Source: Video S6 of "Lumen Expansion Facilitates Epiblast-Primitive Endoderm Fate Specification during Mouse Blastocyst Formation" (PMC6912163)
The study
The authors image mouse pre-implantation embryos live and fixed while the fluid-filled lumen forms and grows, and ask how this relates to the fate and position of the inner cell mass (ICM) cells.

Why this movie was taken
In fixed embryos at about E3.25, a few ICM cells contain an apicosome-like structure, an internal compartment carrying apical polarity proteins. This movie follows one such cell live. Single grey channel: mT, the membrane-targeted fluorescent marker of the mTmG mouse line, which outlines cell membranes; fluid and cell interiors are both dark. No drug treatment is mentioned. One panel, close-up view near the ICM-lumen interface. 15 frames, 15 min apart, clock in h:mm from 0:00 to 3:30. Scale bar 10 µm. The exact stage of this embryo and whether the image is a single plane or a projection are not stated.

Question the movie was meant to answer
What happens over time to the apicosome-like structure, the cell that holds it and their surroundings?

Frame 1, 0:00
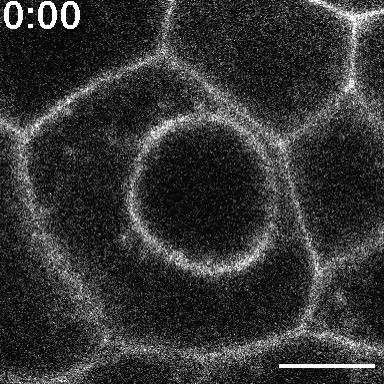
The inner cell mass of the early mouse blastocyst is a cluster of mostly unpolarised cells, enclosed by trophectoderm and bordered on one side by the growing fluid lumen. The outer trophectoderm cells carry apical domains and pump ions, drawing in the water that fills the cavity. An apicosome is apical membrane folded into a compartment inside a single cell; in cultured human pluripotent cells, such compartments can be delivered to the surface and contribute to a shared lumen. The movie asks whether this one persists, shrinks or opens, and what that does to its host and neighbours.

At the start, the host cell holds one large, rounded vacuole about 15 µm across, roughly half the cell's width. Its limiting membrane carries mT about as strongly as the cell borders, so it resembles plasma membrane, though mT cannot show that it is apical. The smooth, rounded outline suggests a fluid-filled compartment under some pressure. It sits off-centre, with only a thin strip of cytoplasm between it and one neighbour-facing border, where release might be easiest. The host border looks continuous and no opening is visible here, but a connection outside this view remains possible. Because fluid and cytoplasm are both dark, I cannot yet tell which surrounding space, if any, is the main lumen.

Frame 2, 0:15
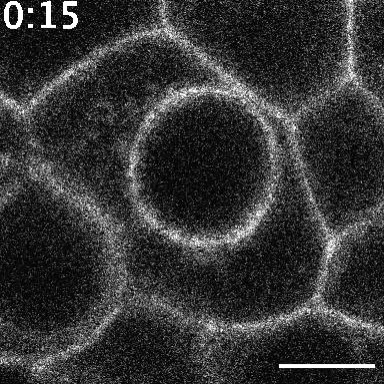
The compartment stays closed and about the same size, 15-16 µm across, while the host cell around it is reshaped. Its mT-positive wall is now sharper and continuous on the side facing the nearby neighbour, and a thin strip of host cytoplasm separates the two membranes along part of that border. Elsewhere they come too close to resolve, but nothing indicates opening. The compartment shifts about 3 µm together with the nearby host borders, so this is mostly tissue or embryo movement rather than transport within the cell.

The clearest change is on the opposite side, where the adjoining dark, rounded space bulges into the host and thins the cytoplasm there from roughly 10 to 3 µm. The vacuole keeps its round outline while the host border gives way, consistent with a tense, fluid-filled compartment. The bulging space may be a rounding neighbour or expanding extracellular fluid; mT cannot distinguish them, and a shift in focal plane could exaggerate the indentation.

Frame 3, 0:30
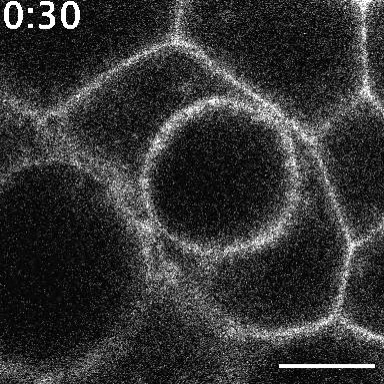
The compartment is still closed and about 16 µm across, but it now lies almost against the dark space that is pressing into its host. That space has widened, its rounded front advancing about 2 µm further than the vacuole's own drift, and the last few micrometres of host cytoplasm between them have thinned until the two membranes merge at one spot. The vacuole wall dims just beside this contact but stays unbroken, and the two interiors remain separate.

The space's interior is now darker than the vacuole's and about half as bright as nearby cytoplasm, which favours fluid, probably the expanding lumen, over a rounding neighbour. If so, this contact is a likelier release site than the neighbour-facing border I suggested at the start. The blurred mT along the front probably reflects a tilted interface, so changing focus may contribute to the approach. The vacuole otherwise moves about 2 µm along with the host's borders, giving no sign of active transport toward the contact.

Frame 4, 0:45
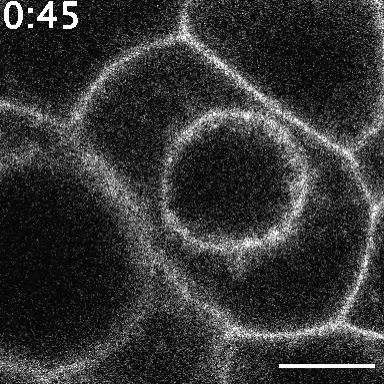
The vacuole remains closed, but it has pulled clear of the lumen-like space and its outline is smaller. A strip of host cytoplasm about 2-3 µm wide again separates them where their membranes met at 0:30, so that contact was temporary or partly an effect of focal plane, which weakens my suggestion of imminent release there. The vacuole is now about 14 µm across instead of 16. Real shrinkage by that much would mean losing roughly a third of its volume in 15 minutes with no visible outlet. Its interior is also hazier than before, as expected when the section lies away from its widest point, so sectioning is the likelier cause, although some fluid or membrane loss cannot be excluded.

The host cell is also rounding: its outer borders bow into its neighbours, and the cytoplasm on the side away from the lumen-like space has roughly doubled in width, to about 5 µm, partly because the vacuole's outline is smaller. Higher cortical tension or relief from neighbour crowding could explain the rest. A faint mT-positive spur, 2-3 µm long, now extends from the vacuole wall into the cytoplasm. It might be membrane being retrieved or added, or a fold seen obliquely; one frame cannot decide.

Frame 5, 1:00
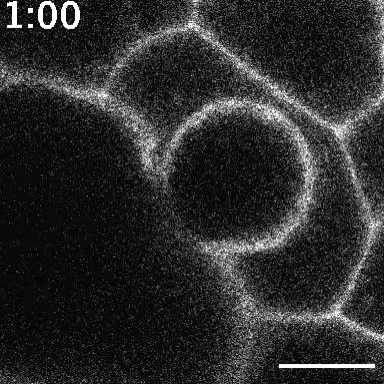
The compartment now sits directly against the lumen, and only a thin, faint partition keeps the two fluids apart. Along about 7 µm of its lumen-facing side, mT drops to roughly a third of its level in the rest of the wall, yet a band persists across the whole stretch, two to three times as bright as the fluid on either side. An open mouth would leave no such band, so the compartment is probably still closed, although a pore too small to resolve remains possible. At both edges the partition meets the host's outer membrane, as expected if compartment wall and host surface lie back to back with almost no cytoplasm between them, a position from which they could fuse. Two stacked membranes should look bright, so the dimness probably means that they are tilted in this section.

The rest of the wall is round and bright, again about 15 µm across, which supports an off-centre section rather than fluid loss at 0:45. Release on this side now looks likely again.

The lumen's boundary has also moved outward by several micrometres, which fits expansion, but a focal change may contribute; fluid from the vacuole is not needed to explain it.

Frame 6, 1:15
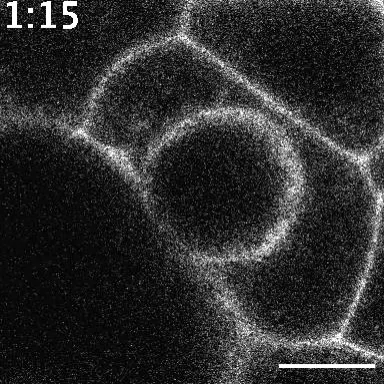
The compartment remains separated from the lumen by the same thin partition, so wall and host surface have now stayed pressed together for at least 15 minutes without a visible break. The partition shows as a dim but continuous mT-positive band, now about half as bright as the rest of the wall, that runs smoothly into the host's lumen-facing surface on both sides. A pore too small to resolve, or a brief opening that resealed between frames, cannot be excluded.

The compartment stays about 15-16 µm across, so nothing suggests fluid loss, but its lumen-facing side is flatter. The nearly straight partition suggests similar pressure on its two sides. It probably contains compartment wall and host surface membrane too close to resolve.

The host's cytoplasm on the far side has widened from about 5 to 8 µm, leaving the compartment closer to the lumen-facing surface. Active positioning, host reshaping or a changed section could explain this; the blurrier deep wall makes focus a real concern.

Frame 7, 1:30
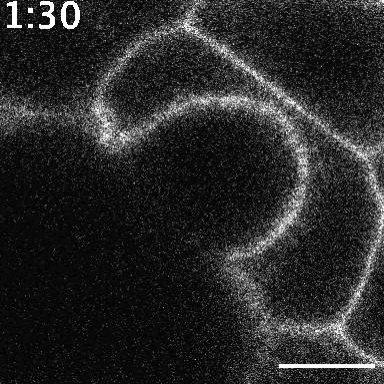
The compartment has now opened into the lumen, so the host cell has probably released its fluid and joined its wall to the lumen-facing surface. The partition seen at 1:00 and 1:15 is gone, leaving a mouth about 16 µm wide, with dark fluid continuous across it and mT-positive membrane turning around both lips. Fusion of wall and surface followed by rapid widening is likely, but both fell between frames. The wall still traces about 38 µm, close to the closed compartment's 48 µm outline minus the lost partition, so most of its membrane appears to be kept.

The lips also changed shape, which a focal shift alone explains poorly. On one side the wall has unrolled from an inward curve to an outward flare, and the adjoining lumen-facing shoulder has shortened from about 9 to 4-5 µm; the other lip keeps its sharp corner. Tension in the merged membrane could be pulling the first lip back.

The cup remains about 14 µm deep, so it has not collapsed. If it was spherical, it held roughly 2 pL; its apical identity remains untested here.

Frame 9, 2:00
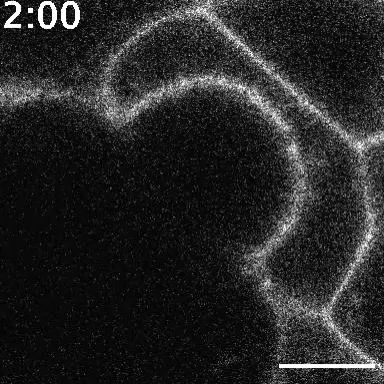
The host cell is folding its opened compartment out into a shallower part of its lumen-facing surface. No partition re-forms, so the release at 1:30 looks lasting rather than a brief opening that resealed. The mouth widens steadily from about 16 to 19 to 20 µm, while the cup becomes shallower, from 14 to about 12 µm, mostly in the first 15 minutes. The mT-positive wall stays bright and its traced length barely changes (roughly 36-38 µm), so the cell seems to be spreading the lips rather than removing much membrane.

Most of the change is in the arm of the host at the lip nearer the lower neighbour: that lip retreats 2-3 µm, and the host's short contact with this neighbour shrinks from about 8 to 5 µm. Cortical tension, or stretching by the growing lumen, could drive this. The neighbours' lumen-facing surfaces also move apart by about 2 µm, which fits expansion better than simple drift, although focus may contribute. A new apical domain remains plausible but unmarked.

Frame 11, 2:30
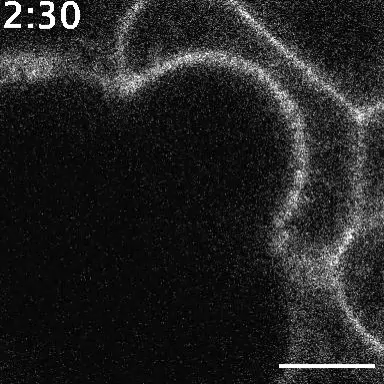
The host cell keeps flattening its opened compartment into a broad lumen-facing surface. The mouth widens from about 20 to 22 µm and the cup shallows slightly, from 12 to about 11 µm, mostly after 2:15. The mT-positive wall stays bright and its traced length, about 35 µm, barely changes, again favouring unfolding over bulk membrane removal.

The two lips behave unequally. After allowing for a shared drift of roughly 3 µm, the lip near the lower neighbour retreats another 3 µm or so, while the opposite lip moves about 1 µm. The pointed retreating lip becomes blunt, and its arm of cytoplasm shortens from about 9 to 6 µm, which fits cortical tension pulling it in or lumen pressure pushing it back.

After 2:15, a rounded neighbour border also appears against the host's deep lower corner, with a new junction above it. The neighbour may be pushing in or rounding up, but the blurred membranes here make a changed section equally plausible.

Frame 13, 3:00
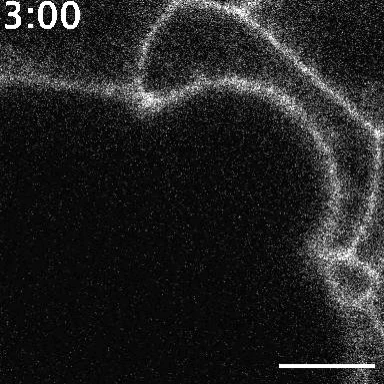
The host cell keeps its opened compartment as a stable, shallow part of its lumen-facing surface, but unfolding is slowing. The mouth narrows by 1-2 µm at 2:45 and returns to about 23 µm at 3:00, so it has no clear net widening. The cup shallows modestly, from about 11 to 9.5 µm, and its bright mT-positive wall keeps nearly the same traced length, again arguing against bulk membrane removal.

The host's lower arm changes more: it is broad and rounded at 2:45, then its cytoplasm thins from about 7 to 4 µm by 3:00. The lower neighbour's lumen boundary retreats about 3 µm beyond the shared drift, so lumen expansion may be stretching this side, though focus could contribute.

The host's deep lower border now bows outward, so the neighbour indentation I noted at 2:30 did not last. A new mT-bounded profile, about 5 µm across, touches the arm's tip; it could be a neighbour's protrusion or a newly sectioned small cell portion.

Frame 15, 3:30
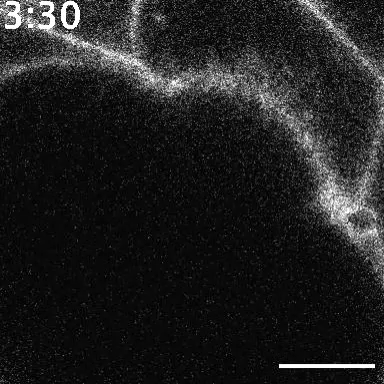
The host cell has flattened most of the former compartment into its lumen-facing surface, though a changed section may exaggerate the final step. At 3:15 the cup is still about 23 µm wide and 9.5-10 µm deep; by 3:30 it is about 20 µm wide and 4.5-5 µm deep. Cytoplasm behind it thickens from about 3.5 to 5.5 to 9.5 µm, and the overhanging lower lip is nearly gone, as expected if the cell body rounds out beneath a relaxing surface.

The wall's traced length also falls, from roughly 32 to 22 µm, so unfolding alone cannot explain this step. Membrane retrieval is possible, but the wall is now broad and hazy, favouring an off-centre or tilted section. The profile at the arm's tip shrinks to about 3 µm, and a thin mT-bounded wedge appears beneath the opposite neighbour; either could reflect cell protrusions or sectioning.

Overall, the movie supports lasting release and incorporation of the compartment into the lumen, but not its apical identity or the host's fate.

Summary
In the early mouse blastocyst, trophectoderm pumps ions and draws water into the lumen beside the ICM. From 0:00 to 0:45, one cell next to the lumen keeps a closed compartment about 15-16 µm across, bounded by mT-positive membrane; its smaller outline at 0:45, about 14 µm, is probably an off-centre section. The lumen's border advances toward it, and at 1:00 and 1:15 only a thin, dim partition, nearly straight by 1:15, separates the two fluids. By 1:30 the partition is gone and the compartment has become a cup, about 16 µm wide and 14 µm deep, continuous with the lumen. Fusion of its wall with the cell surface is the likely route, but it fell between frames.

The cell then unfolds the cup into its lumen-facing surface: about 22 µm wide and 11 µm deep at 2:30, and 20 µm wide and 4.5-5 µm deep at 3:30, although a changed section probably exaggerates the last step. Cortical tension and lumen growth could both drive this flattening.

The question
The movie answers partly. It shows clearly that the compartment does not persist: the host holds it closed at 0:00 and 0:45, only a partition remains at 1:00 and 1:15, the partition is missing at 1:30, and the cup stays open and flattens at 2:30 and 3:30. The host survives to the end as a lumen-bordering cell and gains lumen-facing membrane. The surrounding lumen enlarges in view and becomes continuous with the compartment, while neighbours' lumen-facing borders retreat; drift and focus contribute to these shifts. The movie does not show the moment of fusion, apical identity, the host's fate, or whether such release matters for lumen growth or for ICM fate. Apical identity cannot be assumed from a large vacuole alone: in mouse embryos reduced to a single cell, fluid-filled vacuoles carry the basolateral proteins ATP1A1 and AQP3 (PMC8096435). It follows a single cell.

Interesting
1. The partition is nearly straight at 1:15, while the rest of the wall is round. Pressures may have been nearly equal before opening, perhaps through a small pore. Low confidence, since one section shows it. Test: put fluorescent dextran in the lumen and image every minute to see whether dye enters before the partition disappears.

2. The host unfolds the cup over about two hours, and the lip near the lower neighbour retreats more (1:30-2:30). This suggests uneven cortical tension, adhesion or stretching. Moderate confidence in the asymmetry, low in its cause. Test: image myosin and E-cadherin reporters, cut each lip by laser, and deflate the lumen.

3. The wall's traced length declines slowly, from about 38 µm at 1:30 to 34-35 µm at 2:30 and 32 µm at 3:15, then falls to 22-24 µm at 3:30. The cell may first spread this membrane and later retrieve it. Low confidence for retrieval, because the hazy final wall suggests a tilted section. Test: measure area in 3D stacks, with an endocytic dye and a live apical marker.

